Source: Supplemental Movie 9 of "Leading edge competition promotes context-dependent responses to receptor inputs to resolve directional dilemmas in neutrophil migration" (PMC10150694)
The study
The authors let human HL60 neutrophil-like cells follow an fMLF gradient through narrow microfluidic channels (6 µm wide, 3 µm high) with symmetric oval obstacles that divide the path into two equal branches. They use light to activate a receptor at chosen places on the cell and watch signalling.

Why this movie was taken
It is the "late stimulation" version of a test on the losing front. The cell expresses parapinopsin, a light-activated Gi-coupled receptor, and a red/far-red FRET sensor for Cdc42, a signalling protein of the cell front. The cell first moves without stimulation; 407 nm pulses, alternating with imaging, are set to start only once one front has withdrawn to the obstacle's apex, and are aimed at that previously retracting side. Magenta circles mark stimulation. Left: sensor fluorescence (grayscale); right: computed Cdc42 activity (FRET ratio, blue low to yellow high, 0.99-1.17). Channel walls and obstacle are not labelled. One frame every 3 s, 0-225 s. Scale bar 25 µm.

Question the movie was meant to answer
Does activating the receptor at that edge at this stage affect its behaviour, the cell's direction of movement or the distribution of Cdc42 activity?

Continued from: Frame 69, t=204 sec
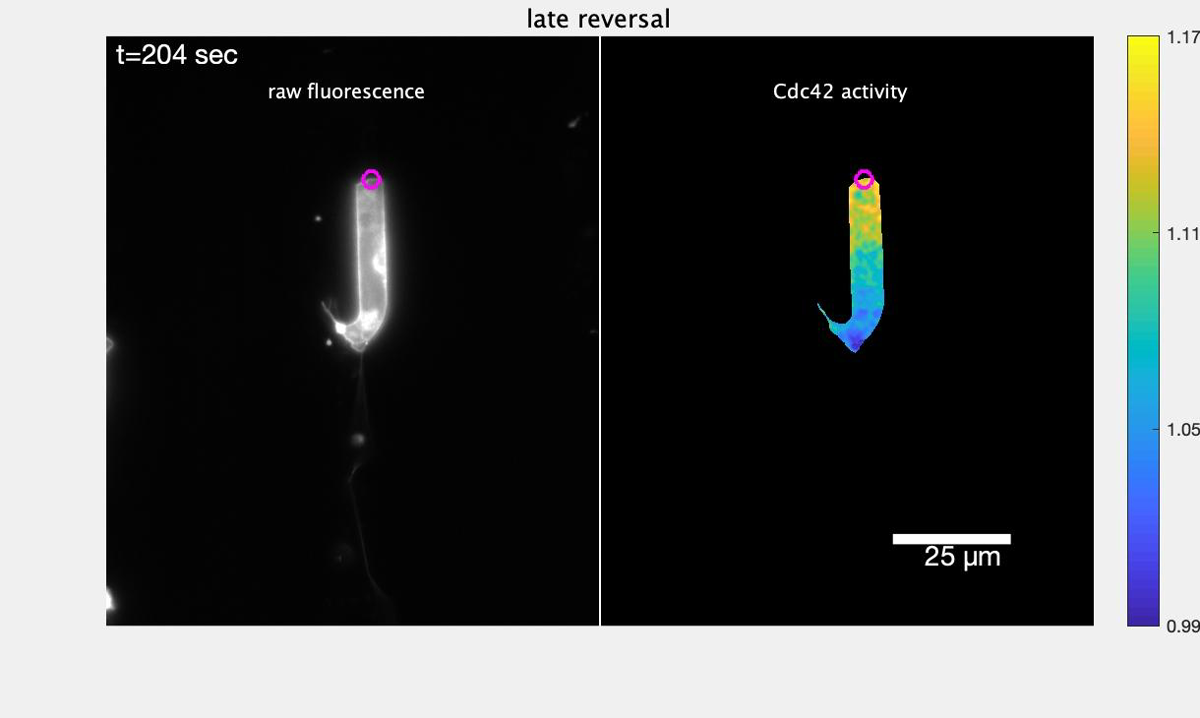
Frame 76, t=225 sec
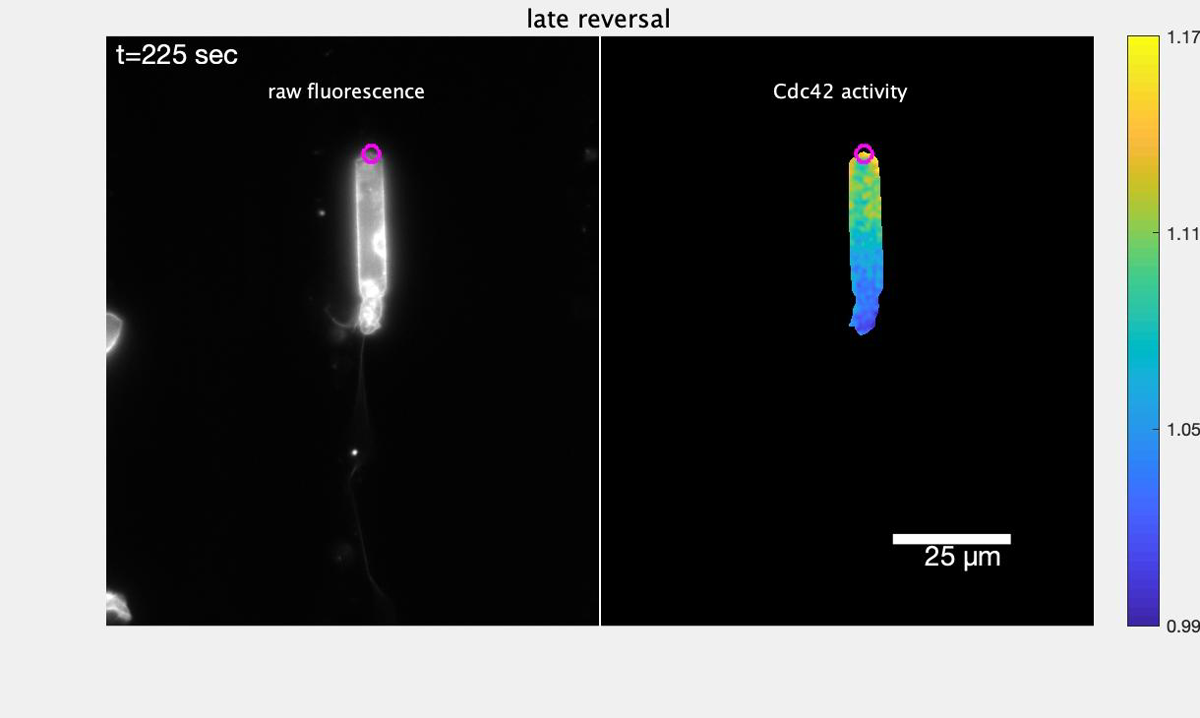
The cell has restored a single front–rear axis in the stimulated branch, completing its change of direction. It takes the last stub of the former winner into its rear, leaving only a thin side strand in fluorescence, probably a retraction fibre. The rear narrows into a bright, knob-like uropod that still trails its original tether.

The front keeps advancing at about 0.25 µm/s (5–6 µm), and the rear, nearly stationary before, now follows by 3–4 µm. With no arm left to absorb, contraction probably pulls up the rear itself. The cell is again about 40 µm long, close to its starting length.

Cdc42 activity again grades from the tip to a low uropod. The active zone keeps much the same length, mostly 12–15 µm, while light continues; the brighter ratio at 204 s was a brief peak that also reached the mid-body. Zone and speed both stay nearly steady, so the front seems stable, but with light on throughout the movie cannot tell whether it would now sustain itself. Late Gi input could thus redirect this cell after its first choice, though one cell without an unstimulated control cannot prove causation.

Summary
This confined HL60 cell moves by keeping Cdc42 activity high at its front and low in its uropod. Active Cdc42 probably promotes actin assembly at the front while myosin, not imaged here, contracts the rear. The cell arrives with one front (0 s), spreads at the obstacle (27 s) and splits into two Cdc42-active fronts (42 s). Symmetry breaks at about 51–57 s. One arm loses Cdc42 activity and retracts about 9 µm, mostly at 66–78 s. The rear swells backward and gains Cdc42 activity, so polarity weakens before any light.

Light is on the retracted stub from 84 s. Cdc42 activity rises there by 90 s, and the stub regrows into an arm by 117 s. The original winner still leads and advances again, but stalls after about 138 s. The stimulated arm overtakes it at 162–168 s, as the rival loses Cdc42 activity and then collapses, fastest at 186–192 s. By 225 s the cell is again a single-fronted plug about 40 µm long, now in the stimulated branch.

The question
Partly answered. After receptor activation at the retracted edge, that edge regains Cdc42 activity within about 6 s and protrudes. The cell then changes branch, with the rival fading by 177 s and one front–rear axis restored by 225 s. High Cdc42 activity moves from the original winner to the stimulated front. In this cell, retraction to the apex was therefore not irreversible.

Causation is less certain. The original winner had already stalled and polarity had weakened before any mark appeared, so spontaneous regrowth is possible. Weakly polarised HL60 cells are known to be easier to redirect (PMC8595366). Two companion movies fit this: a cell lit briefly while its arm was still retracting kept a steep Cdc42 gradient and did not reverse, and a continuously lit cell reversed only after its gradient had flattened. Reversal is not the rule in those assays: their legends report 66 of 244 cells under continuous light and, by subtraction, 5 of 69 under early light. This movie is one late-stimulated cell with no unstimulated or receptor-free control, so it cannot show how often late stimulation works.

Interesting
1. In the rival, Cdc42 activity is down by 162 s, but fast withdrawal starts only after about 171 s. In the first collapse too, activity was already declining when the tip stalled. Signal loss may permit collapse, perhaps by releasing local contraction; in the companion actin–myosin movie, myosin gathers in the losing arm as it withdraws. I am moderately sure of the order. Imaging Cdc42 with myosin or RhoA in many cells, or inhibiting ROCK, would test it.

2. The stimulated front advances at about 0.2 µm/s while the rival still protrudes and about 0.3 µm/s once it fails, with no marked surge during the rival's fastest collapse. Sharing with the rival may slow it a little, but its own actin assembly, rather than incoming cytoplasm or released tension, may limit its speed. Confidence is moderate to low, because light was on throughout. Varying light dose, severing the rival arm with a laser and measuring membrane tension would help.

3. During the first collapse (66–87 s) the rear swells backward, and Cdc42 activity rises through its interior, nearly halving the difference between winning arm and rear before recovering by about 111 s. The rise starts before the light. Displaced cytoplasm may push the rear out and weaken its contractile identity, briefly opening the cell to new input. The swelling and the rise are clear; the link to successful reversal is a guess. Comparing rear Cdc42 activity at light onset in reversing and non-reversing cells, with a non-binding control sensor, would test it.

